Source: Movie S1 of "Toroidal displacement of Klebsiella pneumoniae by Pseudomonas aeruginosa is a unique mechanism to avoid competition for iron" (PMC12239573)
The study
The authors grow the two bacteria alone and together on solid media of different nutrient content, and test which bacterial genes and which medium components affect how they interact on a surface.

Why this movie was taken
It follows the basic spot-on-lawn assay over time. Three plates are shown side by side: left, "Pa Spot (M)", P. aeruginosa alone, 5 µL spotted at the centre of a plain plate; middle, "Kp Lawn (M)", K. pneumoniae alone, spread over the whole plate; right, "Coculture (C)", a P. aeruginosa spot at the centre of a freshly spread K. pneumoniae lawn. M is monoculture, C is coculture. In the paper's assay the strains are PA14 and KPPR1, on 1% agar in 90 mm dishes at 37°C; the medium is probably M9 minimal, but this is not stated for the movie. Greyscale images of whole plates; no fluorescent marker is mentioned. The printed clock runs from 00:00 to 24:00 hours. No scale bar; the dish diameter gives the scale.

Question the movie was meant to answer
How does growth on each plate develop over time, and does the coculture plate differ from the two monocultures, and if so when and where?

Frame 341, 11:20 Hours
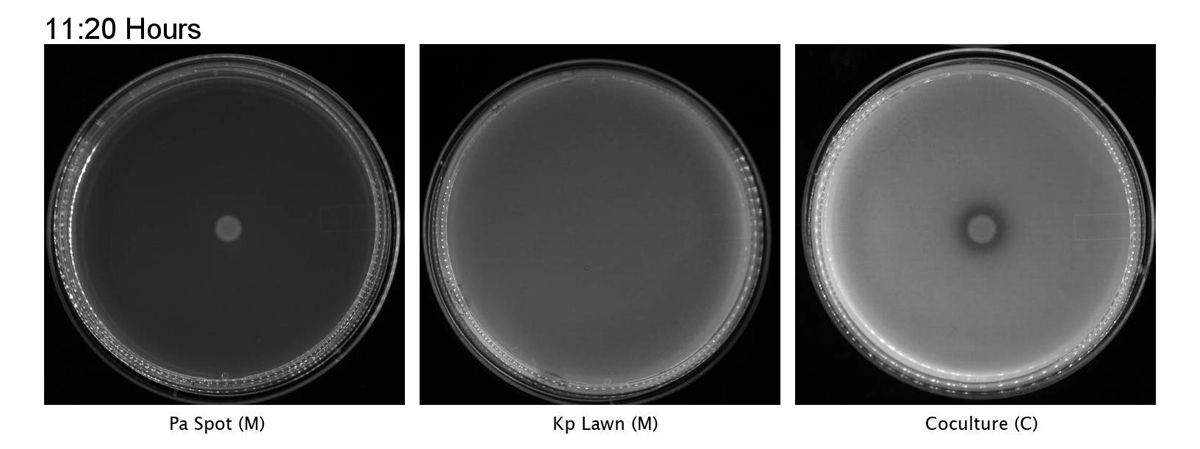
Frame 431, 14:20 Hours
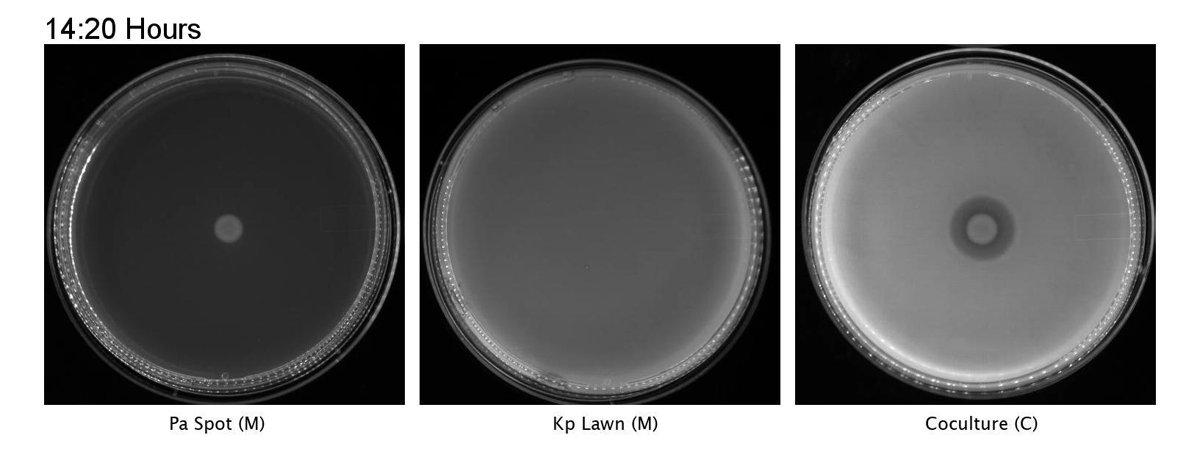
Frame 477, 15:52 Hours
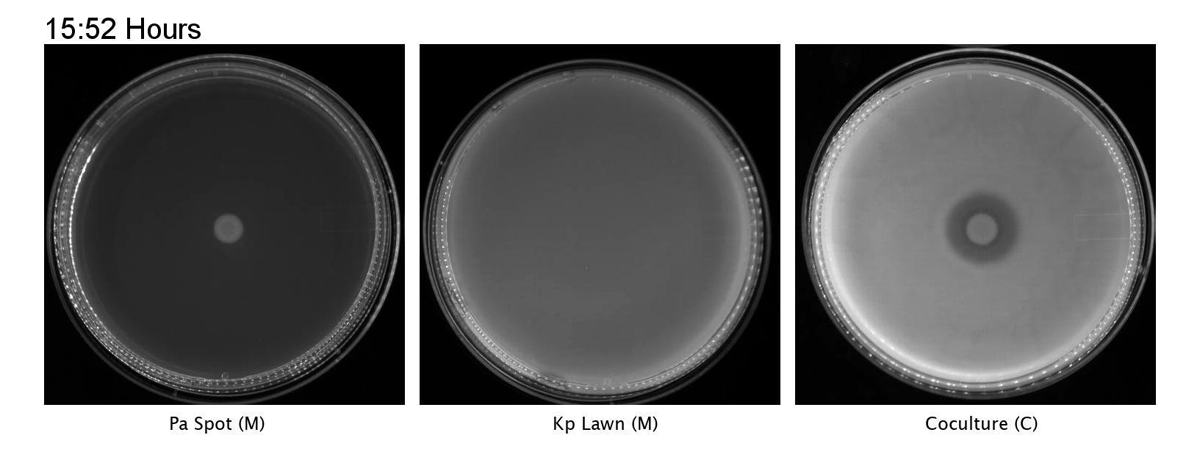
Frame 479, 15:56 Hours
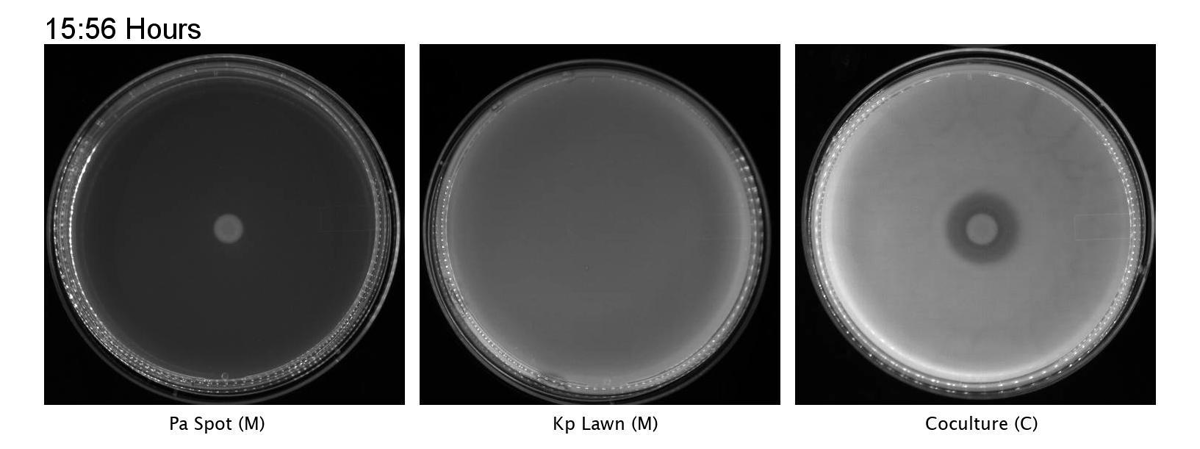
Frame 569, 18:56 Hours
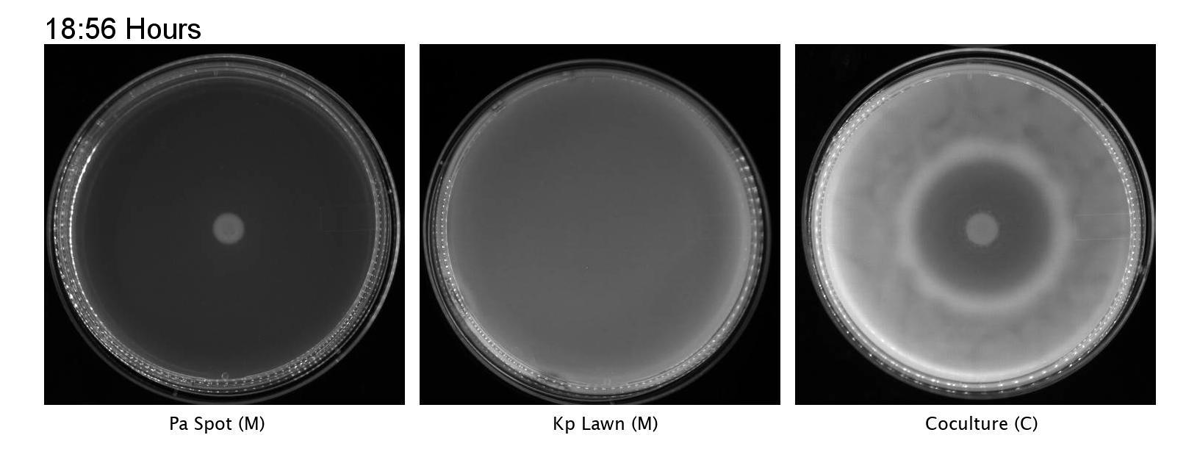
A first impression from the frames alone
Distant lawn becomes mottled and mobile before the fast front starts. Seen: dark streaks appear in far lawn from about 15:00 (clear by frame 474), while the cleared edge is only about 5 mm from the colony. The streaks sharpen and move outward all round the plate. The K. pneumoniae monoculture stays smooth and still. An effect many millimetres ahead of visible clearing, about an hour before the fast phase, suggests that a surface film or mechanical stress reaches the whole lawn first. Established: a surfactant monolayer can run far ahead of the visible deformation it causes, and K. pneumoniae capsule makes a mucoid, deformable layer. Inference: P. aeruginosa may fluidise or shear the whole lawn before opening it. Fluid from the lawn itself or condensation is an alternative.

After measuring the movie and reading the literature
Patches of far lawn mottle before fast clearing
On one filmed plate where Pseudomonas aeruginosa clears a lawn of Klebsiella pneumoniae, patches of distant lawn, mostly near the rim, become faintly mottled before the clearing edge speeds up, but unmistakable outward movement of the lawn begins only together with the fast clearing.

Limits first: this is one coculture plate beside one K. pneumoniae plate, and the tests that would show cause (rhlA time-lapse, humidity replicates, tracers) could not be run.

When Pseudomonas aeruginosa is spotted on a Klebsiella pneumoniae lawn, a cleared disc opens and a dense ring is pushed outward. The first reader saw the distant lawn become streaky and apparently mobile before the fast opening. The first half holds in patches; the second is unproven.

Mottling exceeds nearly anything on the K. pneumoniae plate in 74 of 96 lawn blocks before the front takes off at about 16.2 h, but in only 38 of 96 before 15.5 h. At 27-31 mm from the colony, contrast is 0.63% at 15 h against 0.28% on K. pneumoniae alone. The cleared edge is then 8.5 mm from the centre, moving 0.65 mm/h; it peaks at 4.5 mm/h at 16.9 h. Mottling does not travel out from the colony. Median onset is 15.2 h nearest the rim and 15.9 h nearer in, and the earliest patch sits in a straight-edged dark sector seen only on this plate. A caution: the lawn-free P. aeruginosa plate also drifts by about 1% in the same relative measure, though it is three times darker.

Before 15.5 h, tracking gives mostly outward but tiny displacements, about 0.1 mm/h, that shrink when the background reference is changed. Early creep is therefore neither shown nor excluded. Unmistakable outward motion at all radii starts at 16.0-16.5 h, with the front's acceleration, and is weakest near the rim. The lawn then moves as a coupled, compressing sheet. K. pneumoniae alone shows no consistent motion.

The cause is inference. Surfactant is favoured: Fig 4E shows streaks through the outer lawn after purified rhamnolipid and none after water, and rhlA looks smooth where wild type and rhlB look patchy. These are single end-point panels judged by eye, and wild-type far lawns in Figs S6 and S11 look fairly smooth. Movie S2 gives a weak, one-sided rise. Nothing shows that surfactant had reached the rim by 15 h, and residual liquid is a serious rival.

In the passages read, the paper describes the wave and its rhamnolipid dependence, not the far lawn; several supplementary images and Figs 6-7 were not viewed. A rhamnolipid-dependent layer running beyond P. aeruginosa swarms is already established (PMC10540625). What is left is a single-plate description of a competitor's lawn mottling ahead of fast clearing: a new case of a known kind at most.

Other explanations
1) Plate wetness or condensation (about 0.3): straight-edged early patch peculiar to this plate, strongest at the rim; one dimmer Kp plate is a poor humidity control. Against: from 16.5 h the streaks move outward all round with the lawn, so by then they belong to the lawn and not to the lid.
2) Mechanical precursor (about 0.1): the slow front, with a bright crest from about 13 h, stresses the lawn at a distance. Against: contrast is greatest farthest from the front; strain before 16 h is unresolved.
3) Ageing, iron depletion or capsule change (about 0.05): Kp alone does not mottle, though its brightness differs.
4) Slow lighting or camera change amplified by normalisation (about 0.05 as whole cause): the lawn-free P. aeruginosa plate also changes. Against: Kp stays low, and coculture features later move with the lawn.

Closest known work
Nearest: PMC10540625 (opened): IRIS imaging shows a surfactant layer, absent in delta-rhlAB, extending beyond P. aeruginosa swarm tendrils, overlapping satellite colonies and able to reach the dish boundary while tendrils continue; it cites Deforet 2023 (rhamnolipids swell agar), searched for but not found or opened. Same: surfactant alters the surface ahead of visible bacteria. Differs: swarm agar, no confluent lawn of another species. PMC12239573 (opened): same assay; far lawn not analysed in the passages read. PMC10327653 (opened): circular surfactant boundary encompassing tendrils. PMC9429929 (search listing only): P. aeruginosa rhamnolipids let another species swarm. Left as new: only the description, on one plate, of far mottling of a competitor's lawn before fast clearing.

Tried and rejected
Early pre-front drift: not claimed, since its size depends on the reference subtracted, although its sign is mostly outward. P. aeruginosa plate not used for the threshold, as it has no lawn; its rise is reported as counter-evidence. Automatic torus-peak radius before 16 h: jumps to the bright rim. Measuring mottle in the mutant panels: figures are not in the sandbox, so by eye only. Movie S2 right half: heavily block-compressed.

